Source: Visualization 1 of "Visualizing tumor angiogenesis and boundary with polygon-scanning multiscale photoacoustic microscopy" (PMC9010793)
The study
The authors build a photoacoustic microscope that sweeps its beam with a rotating six-sided mirror, to image wide fields quickly at optical or acoustic resolution, and test it on phantoms and living mice.

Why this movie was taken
It tests fast continuous imaging in a living animal. The ear of an anaesthetised nude mouse (BALB/c, eight weeks old, male, kept at 37 °C) was imaged without any label. The root area of the artery vessels was pressed with a cotton swab for 30 s to block blood flow; time 0 is when the swab was removed. Optical-resolution mode, 532 nm: signal comes from light absorbed by blood, so blood-filled vessels appear red on black; the paper gives no colour scale for the movie. Single panel, top-view maximum amplitude projection. The white arrow marks the vessel position where amplitude was measured. The imaged region was 10 mm × 2 mm; whether the movie is cropped is not stated. Each acquisition took 14 s; the printed clock runs from 0 to 149 s. No scale bar is visible.

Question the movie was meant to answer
Does the blood signal in the ear vessels change after the compression is released, and if so where and how fast?

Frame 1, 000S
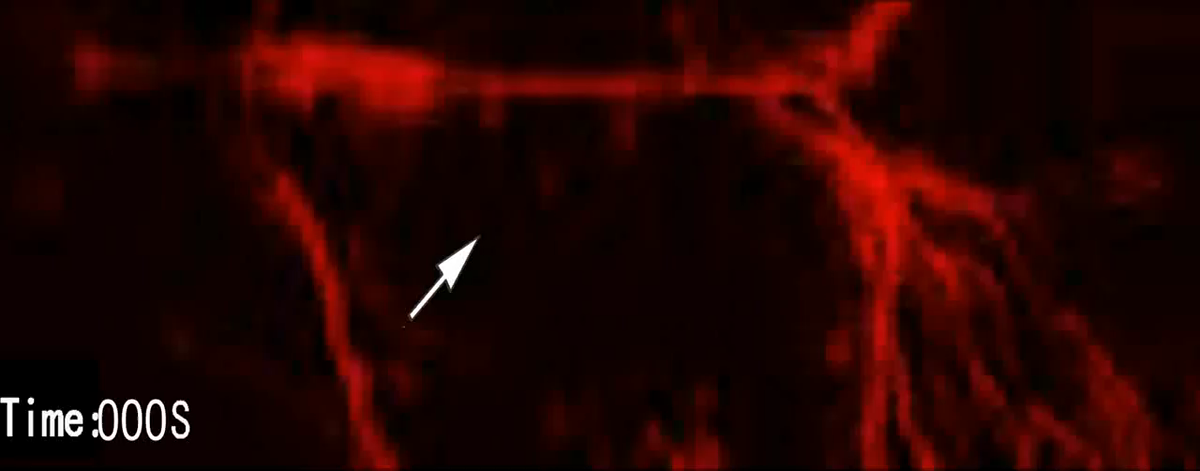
The mouse ear is a thin sheet of skin and cartilage fed by arteries that enter at its root and split into arterioles and capillaries, which drain into veins often running alongside the arteries. Normally, arterial pressure keeps these vessels open and filled with red cells, while smooth muscle in the arteriole walls sets how much blood each territory receives. Haemoglobin supplies the contrast, and because its oxygenated and deoxygenated forms absorb similarly at 532 nm, the signal mainly reports how much blood is present, not its oxygenation or speed. Thirty seconds of pressure on the arterial root has just ended, so the experiment asks where and how quickly blood returns.

At release, the ear is unevenly filled. A long trunk, a branch descending from near one end and a fan of branches at the other still hold blood, so the compression did not empty the whole bed. The tissue between them, including the site marked by the arrow, gives almost no signal, apart from faint stubs off the trunk and patches farther down. Vessels there are probably drained or collapsed, though this frame alone cannot exclude tissue with few resolvable vessels. Blood in the bright vessels may be flowing or stagnant, and arteries cannot be told from veins. Refilling along a defined path would show that a vessel had been there all along.

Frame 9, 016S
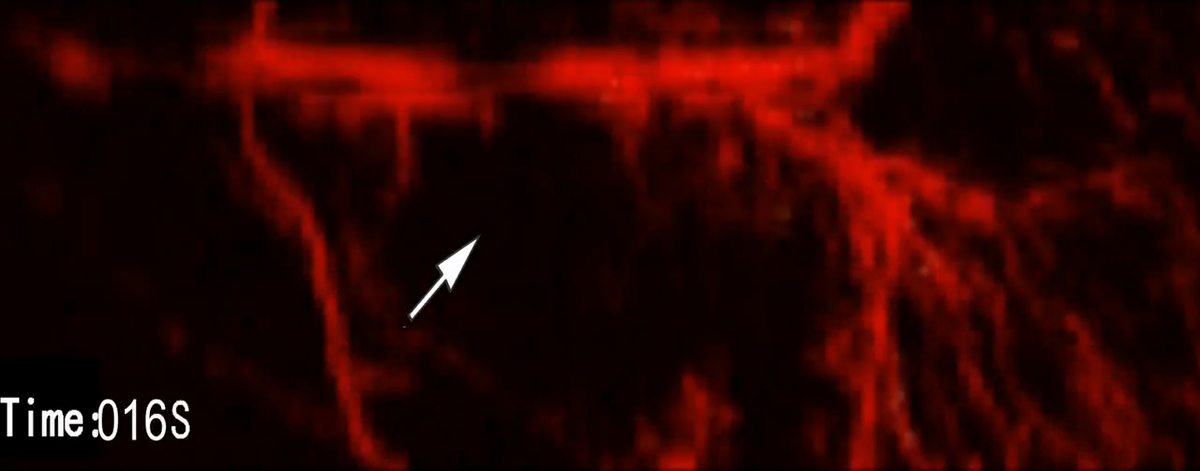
Blood is returning to the large vessels first, while the small vessels of the central territory stay nearly empty. The trunk's half next to the branching fan, a thin line at release, is about four times as wide by 008S and five times by 016S, while the descending branch keeps its calibre and joins the trunk. That contrast makes filling likelier than a brighter scan. Either the vessel wall has distended as pressure returned, or a companion vessel beside it has filled; this projection cannot separate the two. The trunk's short stretch nearest the arrow remains narrow, and its signal weakens.

Side branches from the trunk have lengthened into the dark tissue, and fine vessels have appeared beyond the fan. Those defined paths support the earlier idea that drained vessels were already there. The arrowed site still shows no clear vessel, so its supply has probably not refilled. Restored pressure alone could explain this, though dilation of arterioles after the ischaemia may contribute; without a pre-compression image, overshoot cannot be judged. The picture changes only in steps about 8 s apart on the printed clock, half the stated 14 s per acquisition, so filling cannot be timed finely.

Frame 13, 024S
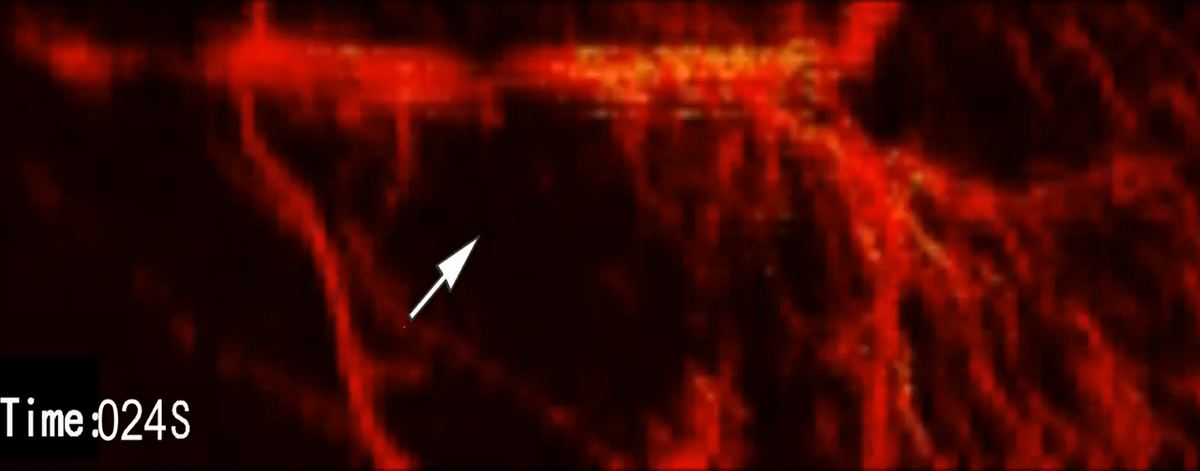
Fine vessels are taking in more blood, while the apparent rise in the large vessels is harder to interpret. In one step at 024S the haemoglobin signal climbs everywhere, most strongly in the trunk beside the fan, by about 40%. The descending branch, whose calibre and signal had barely changed since release, also brightens by about 15%, and even the near-empty tissue brightens. A scan-to-scan rise in laser energy or display gain therefore probably contributes to all of it. The trunk's extra gain could mean more red cells packed in as pressure distends it, but this step alone cannot show that.

The smaller vessels give better evidence. Fine branches below the trunk reach farther into the dark territory, and their signal grows proportionally more than that of the large vessels. Faint oblique vessels also show more clearly on both sides of the descending branch. Filling thus seems to advance from large vessels into narrower ones, as expected if high resistance delays the small branches, though flow direction is not visible.

The arrowed site remains empty and the nearby trunk stretch stays narrow, so recovery is patchy. Local constriction or vessels still closed there could explain the lag.

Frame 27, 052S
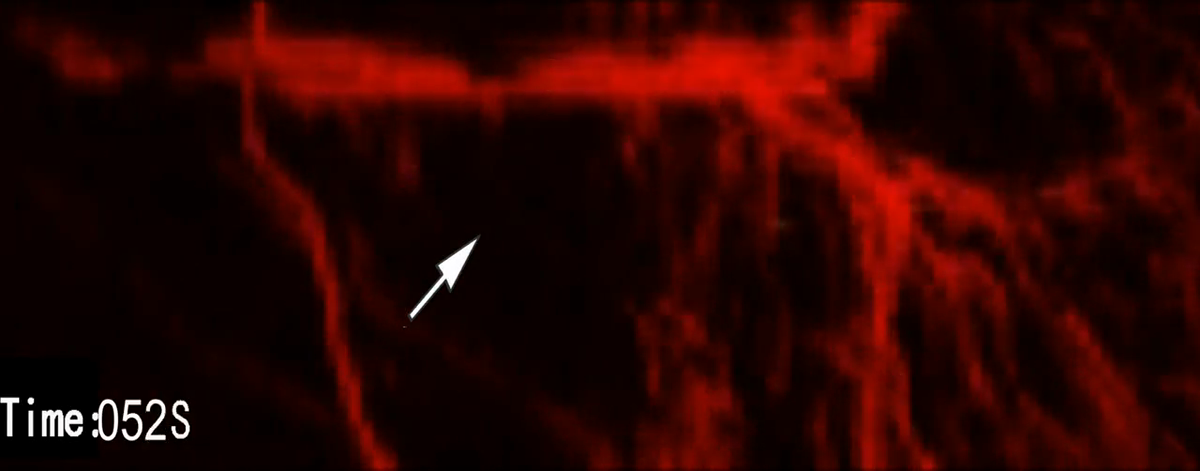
The refilled vessels hold their blood for most of this interval, and more small vessels fill between the trunk and the fan. There, thin strands running down from the trunk become more continuous, and several stay traceable at 052S although the overall signal has fallen. That supports local refilling of narrow, high-resistance branches.

At the last step, haemoglobin signal drops across the ear: the strongest signal disappears from the trunk and fan base, and the faint oblique vessels beside the descending branch nearly vanish. Arterioles regaining tone after a brief post-ischaemic dilation could reduce blood volume, but the large vessels keep their courses and even the background darkens. A change in laser energy, focus or display scaling is therefore likelier.

The dim scan makes a useful comparison, because its brightness is close to that at 016S. The trunk beside the fan is no wider than it was then, whereas the network below it carries clearly more signal. The large vessels had therefore done most of their filling by 016S, and the lasting gain since has been in the small ones.

The arrowed site still shows no resolved vessel, and the trunk nearest it is narrow, so recovery there still lags.

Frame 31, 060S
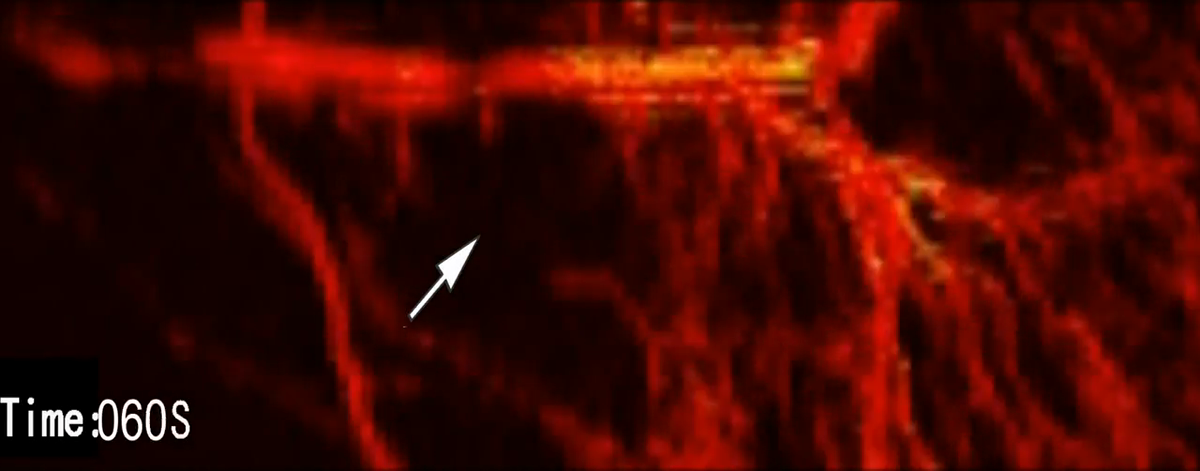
Blood is now reaching the edge of the empty central territory. A short, curved vessel, unresolved at 052S, runs from the arrow's side of the dark area into the fine strands below the trunk, and those strands form a denser network. A vessel appearing along a defined path suggests a drained small vessel has refilled, probably as pressure overcame its high resistance, though its flow direction is unknown. Brightness alone is a poor explanation, because comparably bright scans from 024S to 050S showed no such vessel; better focus could still have helped.

Elsewhere, the haemoglobin signal rebounds in the trunk, the fan base and the oblique vessels beside the descending branch, and the background also rises. The dip thus lasted a single scan, which makes lasting arteriolar constriction unlikely. Scan-to-scan changes in laser energy, focus or display are the simpler explanation; rhythmic vasomotion is possible, but one dim scan cannot show a rhythm.

At the arrow tip, no vessel is resolved even in this stronger scan, and the trunk nearest it remains weak, so refilling there still lags.

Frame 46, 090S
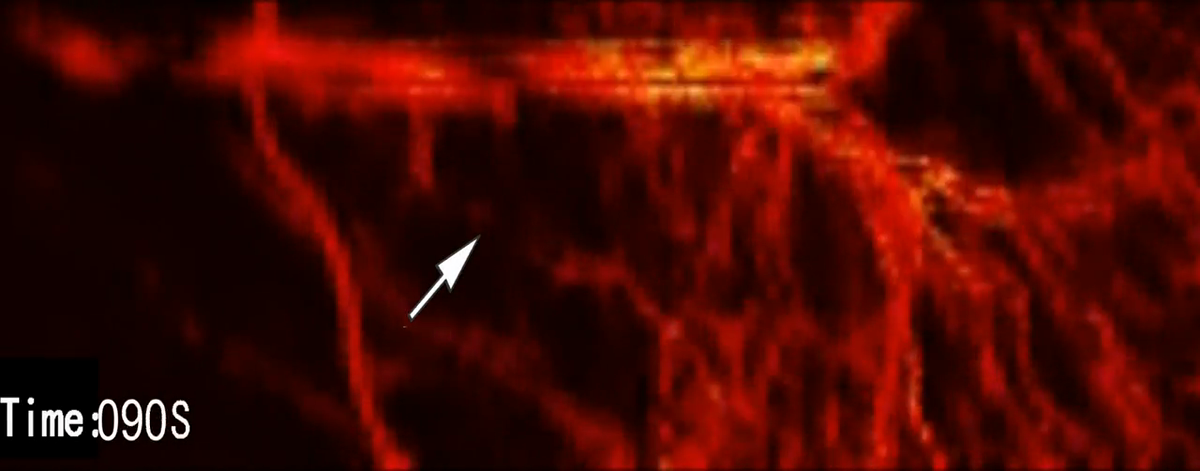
The main vascular bed has largely stopped gaining blood: trunk, fan and descending branch keep their courses, with little lasting change in width, which suggests they are near a new steady volume. Haemoglobin signal in the trunk and fan base drops at 074–080S and recovers by 082S, with the background again following. This second reversible dip supports my reading that laser energy, focus or display varies between scans, though vasomotion is not excluded.

Refilling continues modestly at the edge of the central territory. The short curved vessel persists, staying faintly traceable even through the dip, and is clearly stronger from 082S, so a refilled small vessel is now likelier than a brightness effect. On the arrow's other side, a trunk branch stays filled, and at 068–080S a faint hooked extension points toward the arrow tip. It survives the dim scan but is barely resolved by 090S. The neighbouring trunk stretch looks continuous, then gapped, then wider with scan-line breaks, so slight ear movement could mimic its filling. The arrowed site still holds no clear vessel.

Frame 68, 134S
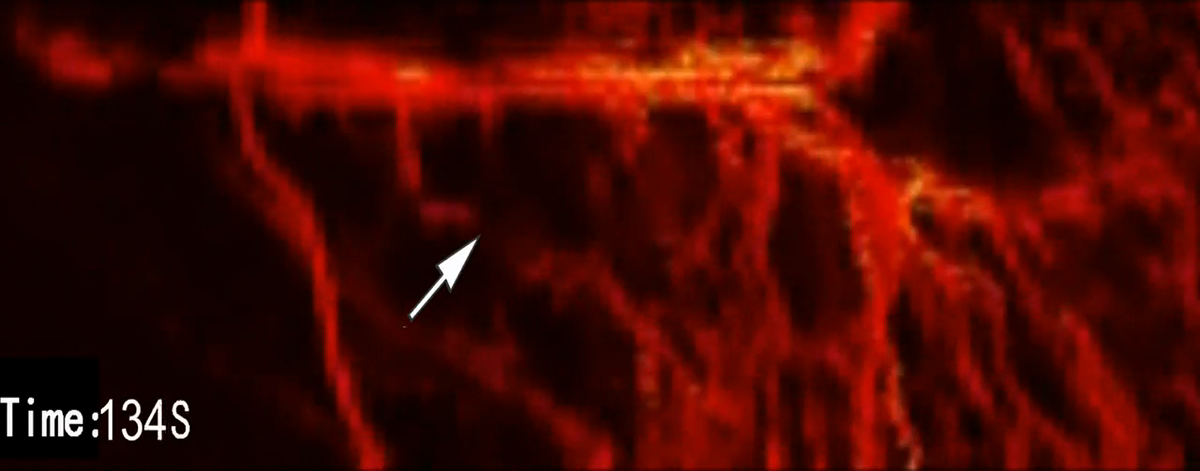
A small vessel beside the arrow tip is now carrying enough blood to be resolved, while the rest of the bed holds near its plateau. The faint hook noted earlier, off the trunk branch on that side, returns in scan after scan from 098S and strengthens. It is joined to its branch at 098–110S and again at 126–132S, when it slopes to the arrow tip; at 120S and 134S it is strongest but looks like a short segment detached from the branch. Its recurrence along one path makes late refilling of an existing vessel likely, with high resistance or slow reopening of a narrow branch explaining the delay. The ear shifts slightly between scans under the fixed arrow, so its changing outline is probably movement or focus, and neither the onset nor the amount of filling is precise.

Trunk, fan and descending branch keep their calibre, and their haemoglobin signal only flickers, which argues against further large-vessel filling. The trunk stretch nearest the arrow alternates between gapped and continuous, so its recovery remains uncertain. The short curved vessel across the dark territory persists, fading somewhat at 112S and 134S, when the hook is strong.

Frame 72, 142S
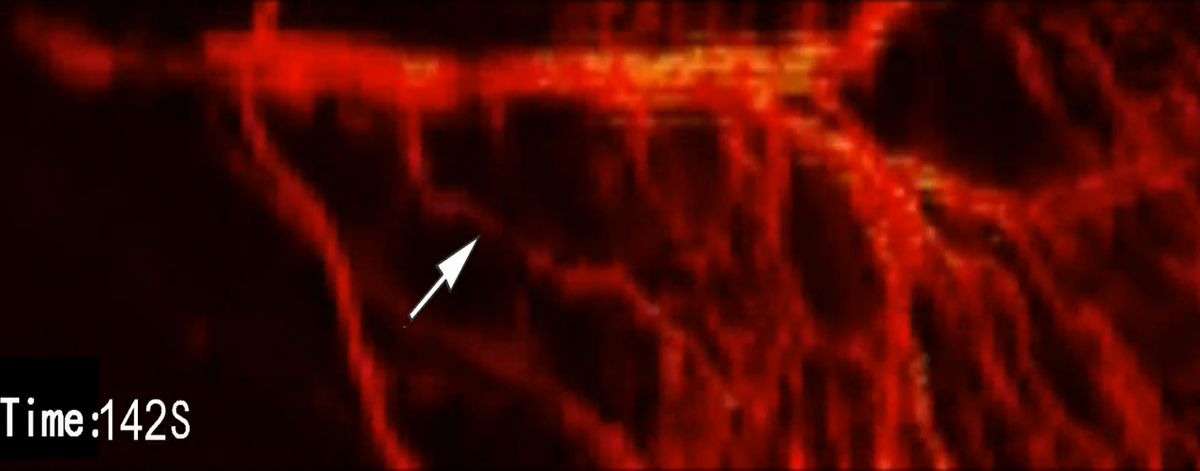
Blood now fills an almost continuous small vessel across the formerly empty territory. The hooked segment, detached from its trunk branch at 134S, rejoins it at 142S, as it did at 126–132S, and slopes to the arrow tip. Beyond a short, weak gap, its course lines up with the short curved vessel leading into the fine strands. The two may be ends of one connecting vessel that refilled from its ends, leaving the middle last. Low pressure difference along a narrow connection could explain that delay, though flow direction remains unseen.

The change arrives in one step at 142S, and the ear shifts at the same time, with branches beyond the fan also looking sharper. Because the join has come and gone before, less motion or better focus probably revealed blood already present, so this step does not time the filling.

Trunk and fan show no clear lasting gain in blood, consistent with their plateau.

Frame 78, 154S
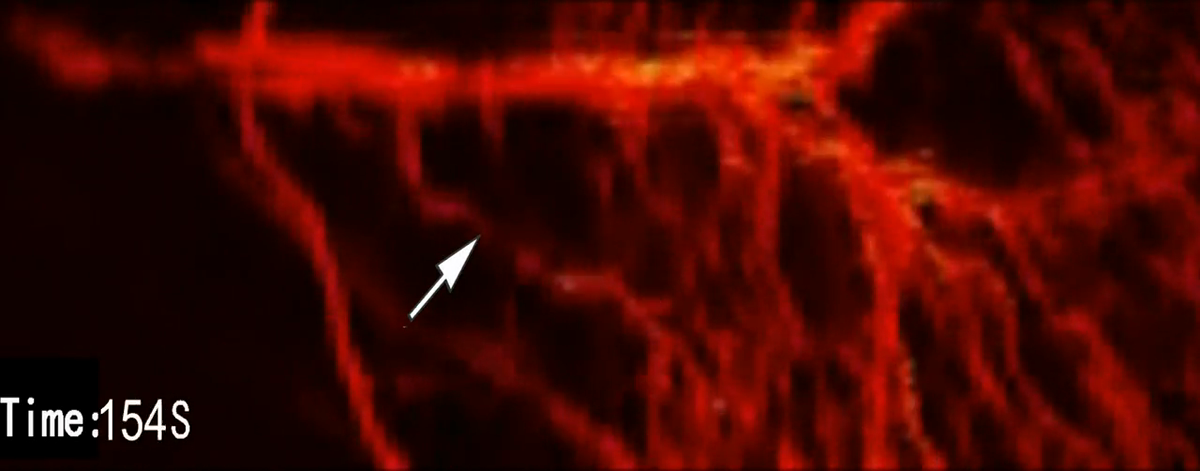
The small connecting vessel across the formerly empty territory keeps its blood in a further scan, which makes refilling likelier than a one-scan gain in sharpness. At 148S the ear shifts slightly, yet the hooked segment still runs from its trunk branch to the arrow tip, and the curved vessel beyond it stays distinct, with a stronger spot of haemoglobin signal near its start. The short weak gap between them has not closed. Few red cells there, a constricted stretch or a dip out of focus could each explain it, so a continuous connection remains an inference.

The larger bed shows no clear further gain in blood. Trunk signal falls somewhat and its stretch nearest the arrow looks thinner and streaked, but this arrives with the ear's shift and gives no firm evidence of constriction. The fan's branches keep their courses. Recovery thus looks early in large vessels and late in this narrow link, consistent with high resistance or slow reopening, although without a pre-compression image its completeness is unknown.

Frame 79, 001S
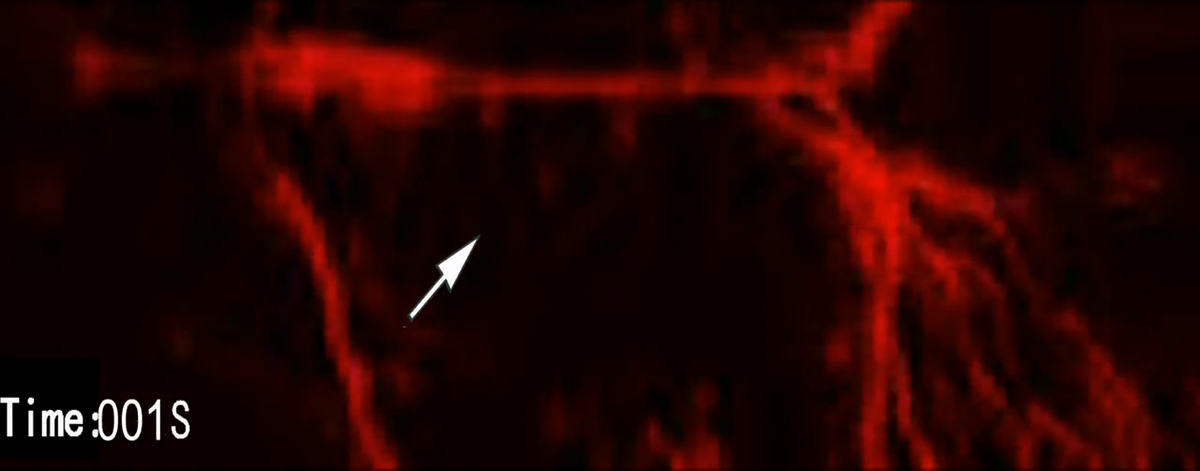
The ear has not drained again: the clock jumps from 154S to 001S and the bed returns to the pattern seen at release, so the movie has almost certainly restarted, and a second compression is unlikely.

The restart sets the two ends of the recovery side by side. Just after release, the descending branch and the main stems of the fan already hold blood at nearly their later calibre, while the trunk beside the fan is a thin line and the territory below it lacks its network. By 154S that trunk stretch is broad, the descending branch joins the trunk without its early faint gap, and fine vessels cross the territory, including the hooked segment at the arrow tip. Brightness differences alone would not add so many vessels while leaving the main stems similar. Some early stubs line up with later side branches, supporting refilling of existing vessels. Retained blood in the stems could reflect venous trapping or incomplete drainage.

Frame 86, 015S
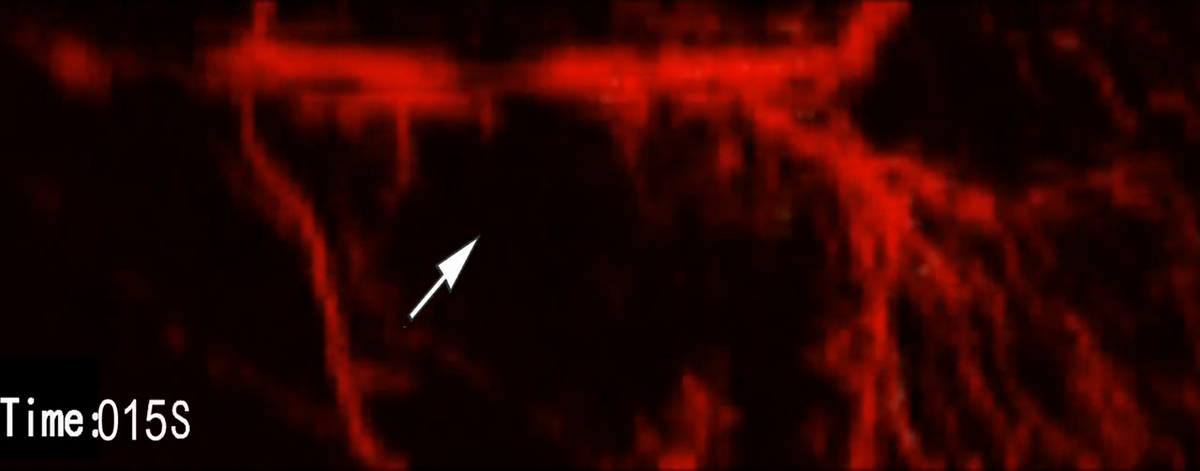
The replay shows the same first recovery, so it adds no independent evidence, but it separates two stages. Blood first fills the large vessels: by 009S the trunk beside the fan has broadened, the descending branch has joined the trunk, and short side branches have lengthened. The fine vessels follow by 015S, as strands between trunk and fan and beyond the fan fill in. This order fits narrow, high-resistance vessels refilling later.

By 015S, parallel strands are visible along the trunk's half beside the descending branch. An artery and a companion vein are therefore possible there, so trunk widening need not be wall distension alone. The stretch nearest the arrow fades while its neighbours strengthen; local constriction, ear shift or loss of focus could each do this. The arrowed site remains empty.

The image changes only at about 008S and 015S and is static in between, so the order of the two stages is firmer than their exact times.

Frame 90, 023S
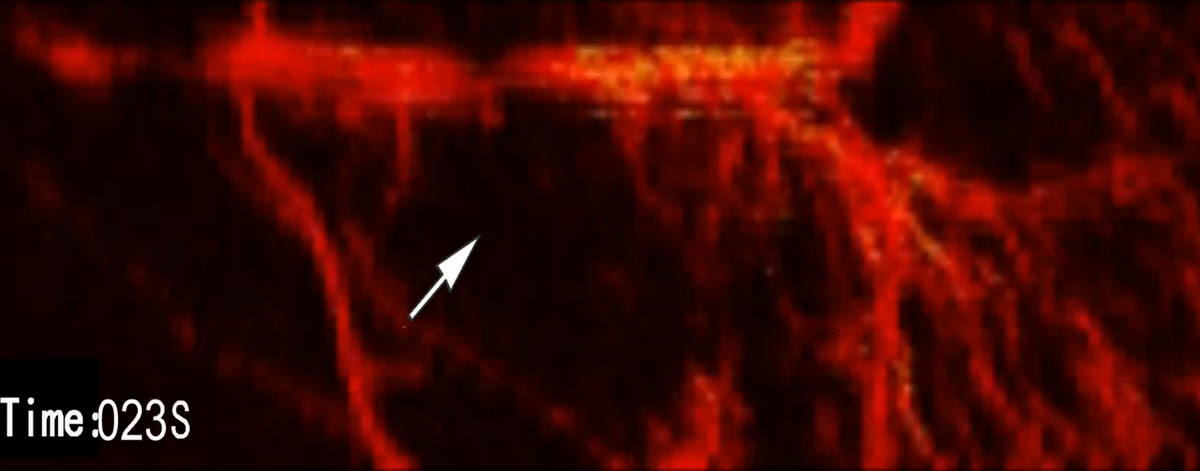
Fine vessels gain blood again as the early recovery replays, which confirms nothing independently; whether the large vessels gain any is less clear. The bed is unchanged through 021S, then the haemoglobin signal steps up at 023S, most strongly in the trunk beside the fan and along the fan's main branches.

Much of this gain is probably optical: the near-empty tissue brightens, the descending branch brightens too, and the fan shifts slightly. Filling remains plausible where continuity improves. An oblique vessel running from the descending branch beneath the dark territory can now be followed much farther, and the side vessel arching away from the fan base looks less broken.

The parallel strands in the trunk's other half merge into one broad band. Distension of neighbouring vessels could close the gap, but so could stronger signal or blur, so an artery-vein pair remains unproven.

The arrowed site stays empty and the trunk nearest it stays narrow, so recovery is still local.

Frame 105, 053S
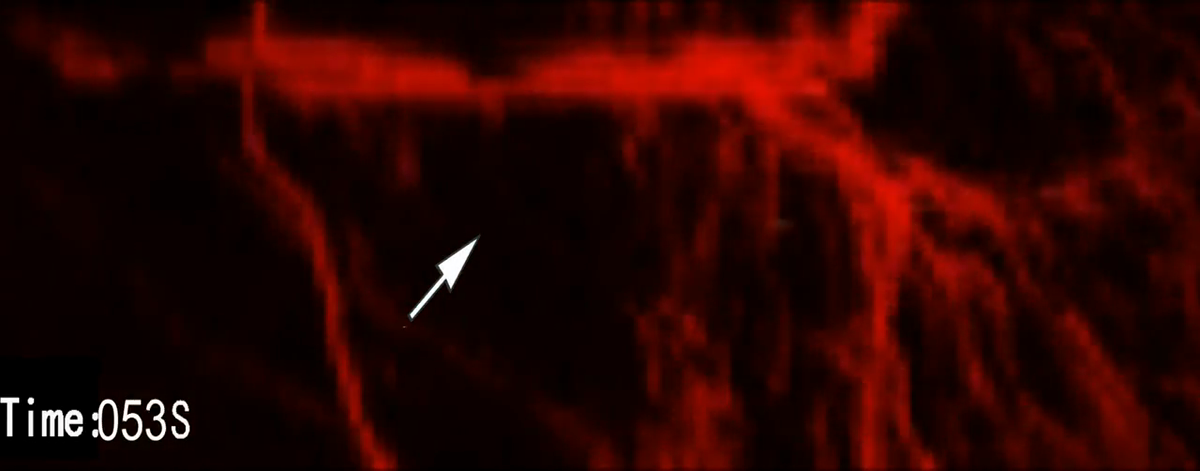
Fine vessels between trunk and fan are filling with blood while the large vessels keep their courses with no clear lasting gain in calibre. This replays the recovery already seen, so it adds detail rather than independent evidence. At 023S the network's lower part is an isolated blood-filled patch. From 033S to 049S, strands appear above it and approach those descending from the trunk. One thin strand beside the fan's main stem emerges by 037S and remains traceable at 053S despite weaker signal overall. Blood may therefore enter this network from both ends, fitting narrow, high-resistance links filling late, although flow direction is unseen.

The haemoglobin signal then falls in a single step at 053S. The oblique vessels nearly disappear, the vessel arching from the fan base looks broken, and the descending branch looks thinner. Because the background darkens too, a laser, focus or display change explains this better than constriction.

The arrowed site still shows no resolved vessel, so its refilling lags behind this network.

